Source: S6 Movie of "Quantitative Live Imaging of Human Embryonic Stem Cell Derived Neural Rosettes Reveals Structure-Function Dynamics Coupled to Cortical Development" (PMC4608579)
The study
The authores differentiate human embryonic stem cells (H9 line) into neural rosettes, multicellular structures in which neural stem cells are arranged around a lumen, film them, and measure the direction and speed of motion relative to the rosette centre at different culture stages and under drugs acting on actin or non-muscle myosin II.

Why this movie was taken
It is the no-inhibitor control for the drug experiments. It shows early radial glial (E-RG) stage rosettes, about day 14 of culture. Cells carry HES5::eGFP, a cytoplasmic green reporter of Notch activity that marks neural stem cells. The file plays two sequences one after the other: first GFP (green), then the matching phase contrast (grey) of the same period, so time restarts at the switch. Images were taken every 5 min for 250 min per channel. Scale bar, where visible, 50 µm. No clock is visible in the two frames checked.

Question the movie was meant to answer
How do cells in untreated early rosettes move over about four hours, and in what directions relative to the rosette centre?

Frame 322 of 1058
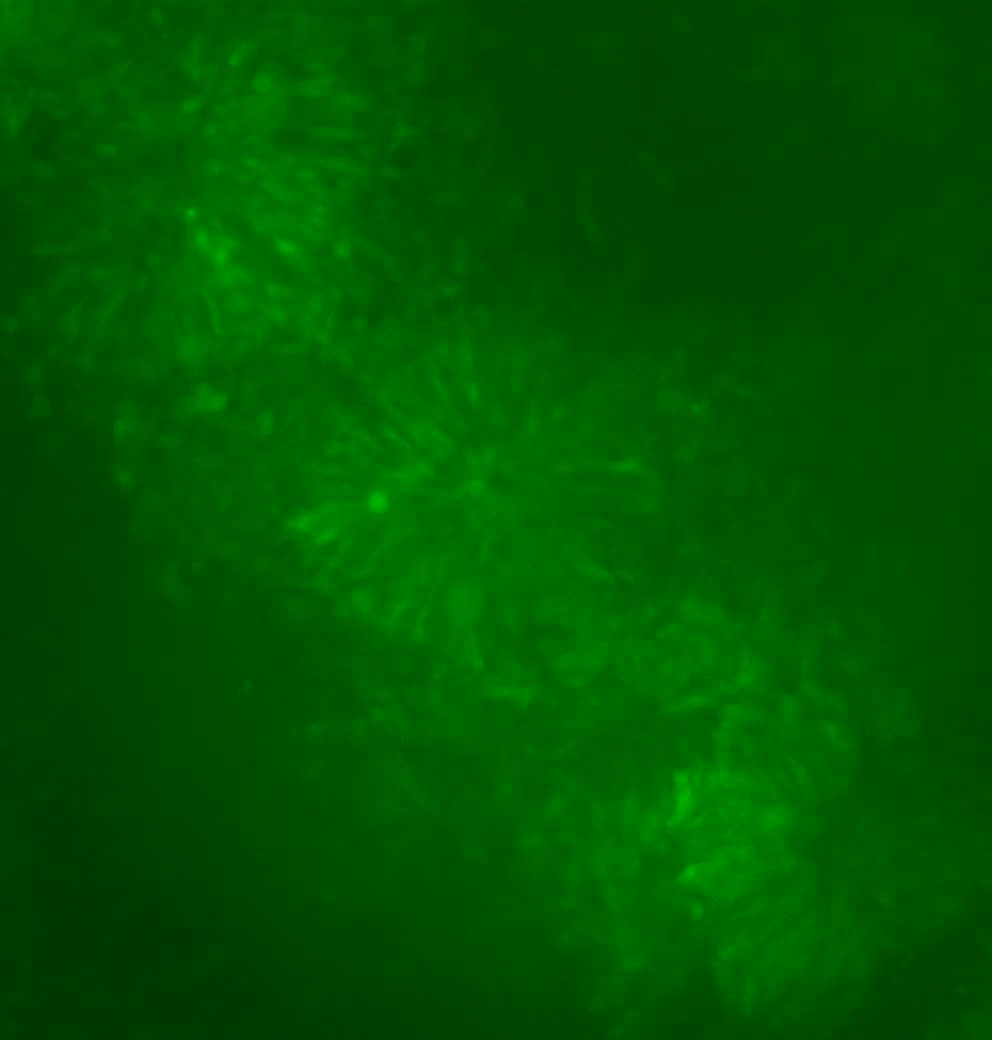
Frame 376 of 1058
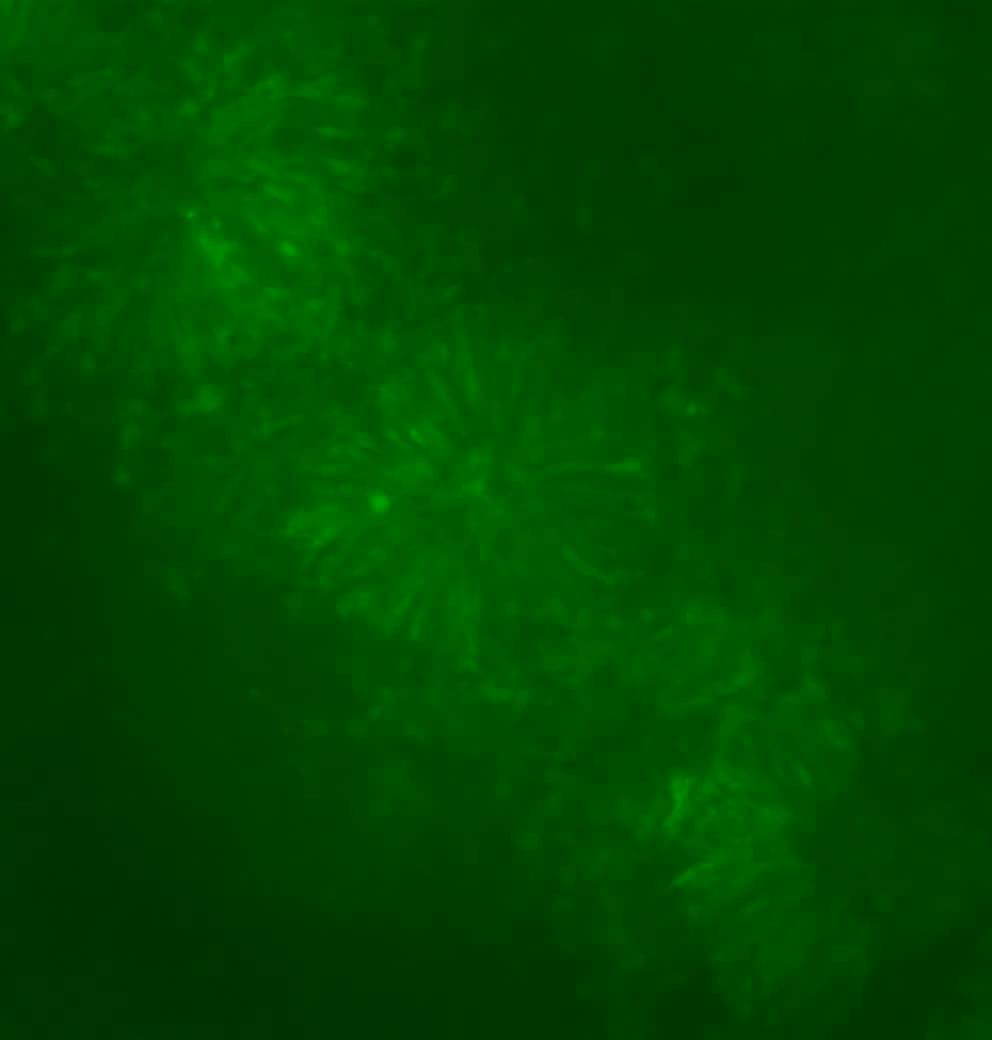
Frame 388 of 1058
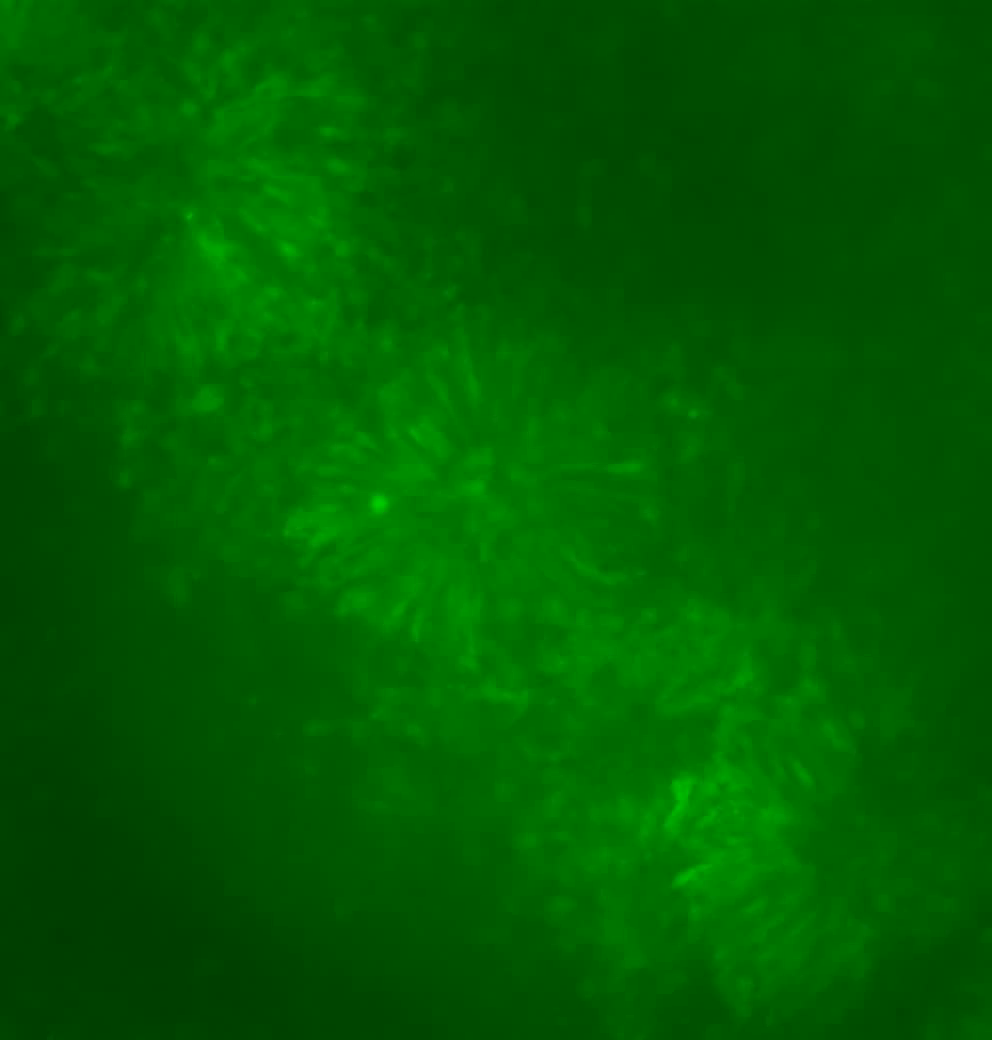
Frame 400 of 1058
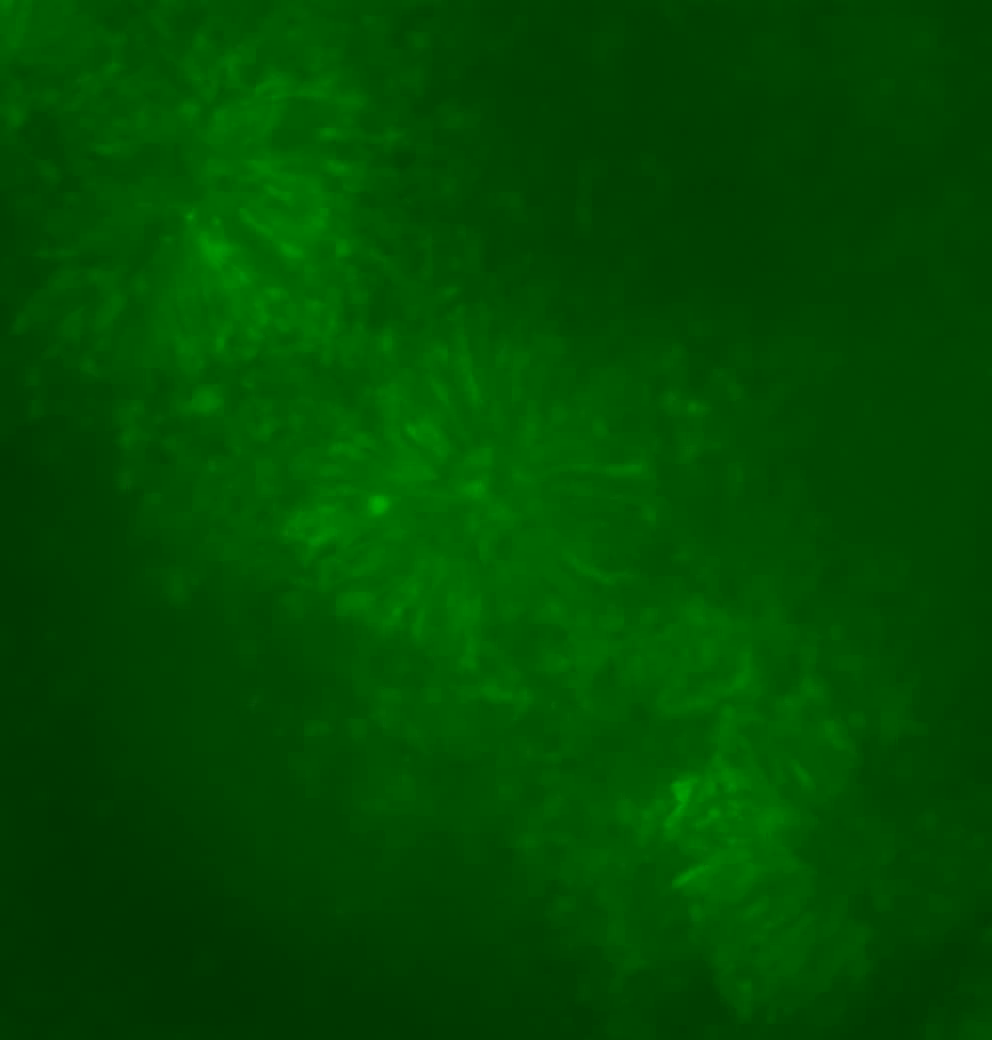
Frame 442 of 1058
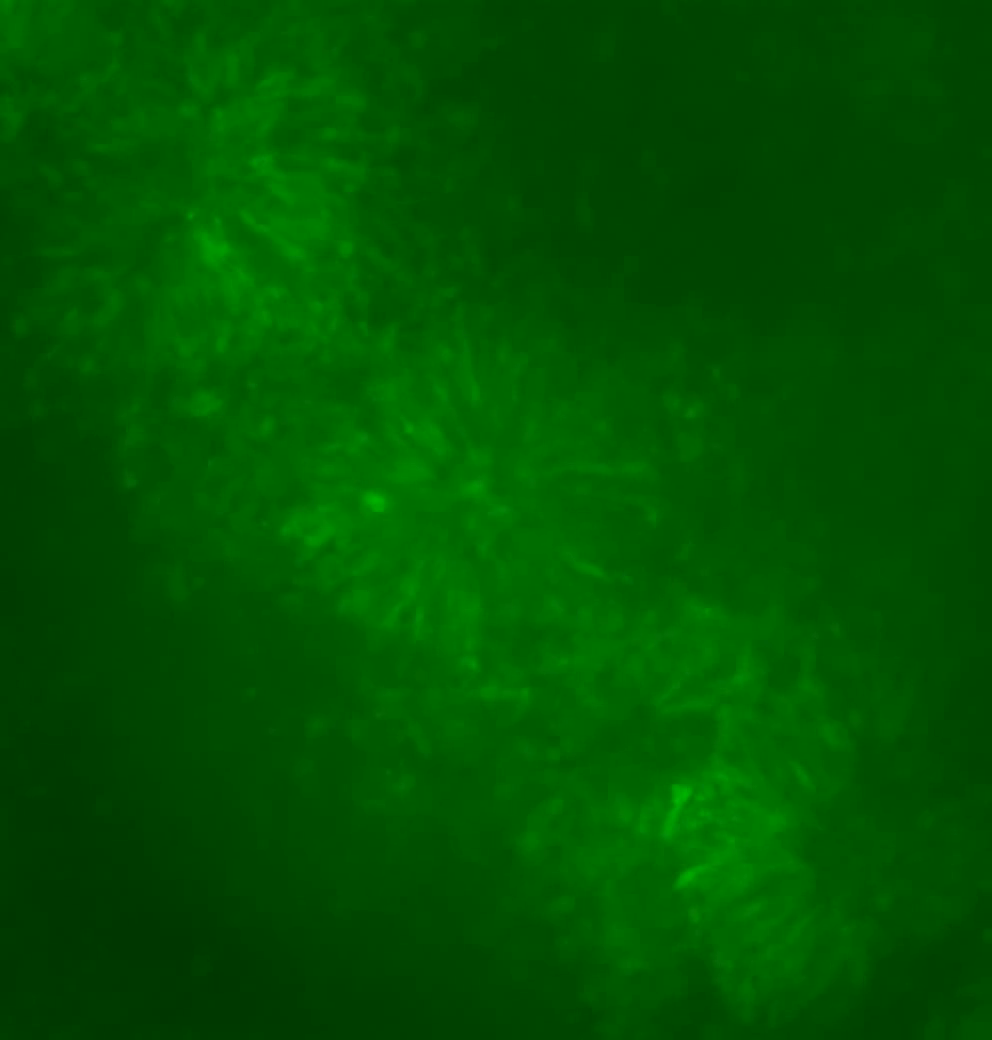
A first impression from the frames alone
A HES5-bright spoke empties at its outer part and rounds into a sphere well away from the lumen, then re-elongates. Seen: a long GFP-filled spoke condenses at its inner end into a compact sphere (clear by 302-322), stays round and nearly fixed through 400, and is elongated by 423-442. No daughters or fragments are resolved. Established: neuroepithelial progenitors usually round for mitosis at the apical surface. Inference: this could be a non-apical mitosis, a reversible swelling or contraction without division, or a dying cell. The return to an elongated profile makes simple apoptosis less attractive.

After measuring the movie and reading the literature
A neural stem cell rounds up, probably dividing
One glowing stem cell in a human neural rosette draws itself in, sits as a roughly 12-micrometre ball for about 50 minutes and then spreads out again, which is most likely an ordinary cell division, although two daughter cells were never resolved.

What could not be tested comes first. The movie has no chromosome, death or apical marker and no z-stack, and in this single cell (n = 1) two daughters were looked for and not resolved. Division and its position relative to the apical surface are therefore inferences.

The shape change itself is real. A HES5::eGFP-filled radial profile on the left flank of the middle rosette, about 28-30 by 8 um, empties from its outer end while its brightest part moves about 15 um toward the rosette centre. Within about 25 minutes it is a compact ball 10-13 um wide. It stays round and almost still for about 50 minutes, becomes oval, then dims and spreads. Its total GFP stays roughly constant through the event. Each image is held for about 11 file frames and brightness flickers between images, but the change runs through some 20 independent images without relevant drift.

The best reading is ordinary mitosis (about 75%). Inward soma movement, rounding and re-spreading are the established sequence for neuroepithelial cells. The movie holds three clear round-ups; in one of the three, outside the rosettes at (650,184), a ball of similar width lasts about 45 minutes and splits into two bodies 14 um apart. The target looks bilobed when division would be expected, but two bodies fit no better than one ellipse, its long axis wanders, and the third round-up shows no daughters. Rounding without division (about 16%) stays open. Death is less likely: no fragments form and the signal spreads out again.

The first reader's interest was location. The ball is 72-82 um from the rosette centre and, by eye, about 30 um outside the central disc in phase contrast. Mitotic somata are reported within about 10 um of the apical surface, so a non-apical division is not excluded (about 15%). But the apical surface of this large rosette was never located, and the film is widefield. The paper's Fig 7B control panel, stained for phospho-histone H3 right after the experiment, has the same three-rosette diagonal and is probably this field. About 11 mitoses surround the middle rosette centre at a spread of distances that includes this cell's, near the outer edge (aligned by eye). Many others lie outside rosettes.

No clean repeat was found in three other movies; the cytochalasin movie has two similar but unclear compactions. Live mitosis of human apical progenitors (PMC5110243) and non-apical divisions in other neuroepithelia (PMC5356445) are known. The finding is ordinary.

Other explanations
1. True non-apical (subapical/basal) mitosis, a sub-case of mitosis: about 15%. For: rounds about 30 um outside the visible disc, whereas M-phase somata are reported within about 10 um of the apical surface (abstract). Against: apical surface not located; control PHH3 spots spread out to similar and larger radii; widefield. Untested.
2. Reversible rounding or contraction without division: about 16%. For: no resolved daughters in the target; 2 of 3 round-ups in this movie show none. Against: same size and round time as the one visible division, and inward approach.
3. Dying cell: about 5%. For: compact and bright; shrinks to 15-17 px at k34-35; a small unassigned bright ring lies beside it in phase at k34-k40. Against: no fragments; GFP kept; re-spreads. No death marker.
4. Focus change or a spoke tilting end-on: about 4%. For: widefield; final dimming and spreading could be defocus. Against: outer part empties progressively over several images and neighbours do not blur together (by eye).
5. Display artefact: under 1%. Brightness flickers between images, but measures are locally normalised, peak is at most 201, and the shape evolves over about 20 independent images.

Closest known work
PMC4608579 (source, opened): fixed PHH3 maps of the same rosette type, probably the same field; no single-cell history. Nearest.
PMC5110243 (opened in part): live mitosis of apical progenitors in human cerebral organoids and fetal cortex, phases timed by chromosomes; same process, with DNA label, in slices.
PMC5356445 (opened in part): non-apical progenitors dividing away from the apical surface in zebrafish CNS by live imaging and PH3, and it reviews subapical progenitors that keep apical contact; has the polarity landmarks missing here.
PMC5931692 (abstract only): M-phase somata round up in the subapical space, within about 10 um of the surface.
PMC7593581 (opened, keyword): hPSC rosette formation; nothing on mitosis position returned.
Left as new: only this one cell's film record in a HES5 rosette; no new principle.

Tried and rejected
Resolving daughters by one- versus two-Gaussian fits: failed in the target, worked in the visible division. Phase contrast at the sphere: a dark patch, no decisive mitotic figure, and a small bright ring nearby at k34-k40 that I could not assign. Simple round-blob detector: mostly stationary bright knots; replaced by an event score, whose hits in other movies are mostly irregular. Pixel registration to Fig 7B: figure file not available to scripts, so eye-read. Duration of human mitosis in minutes: not in the passages of PMC5110243 read.

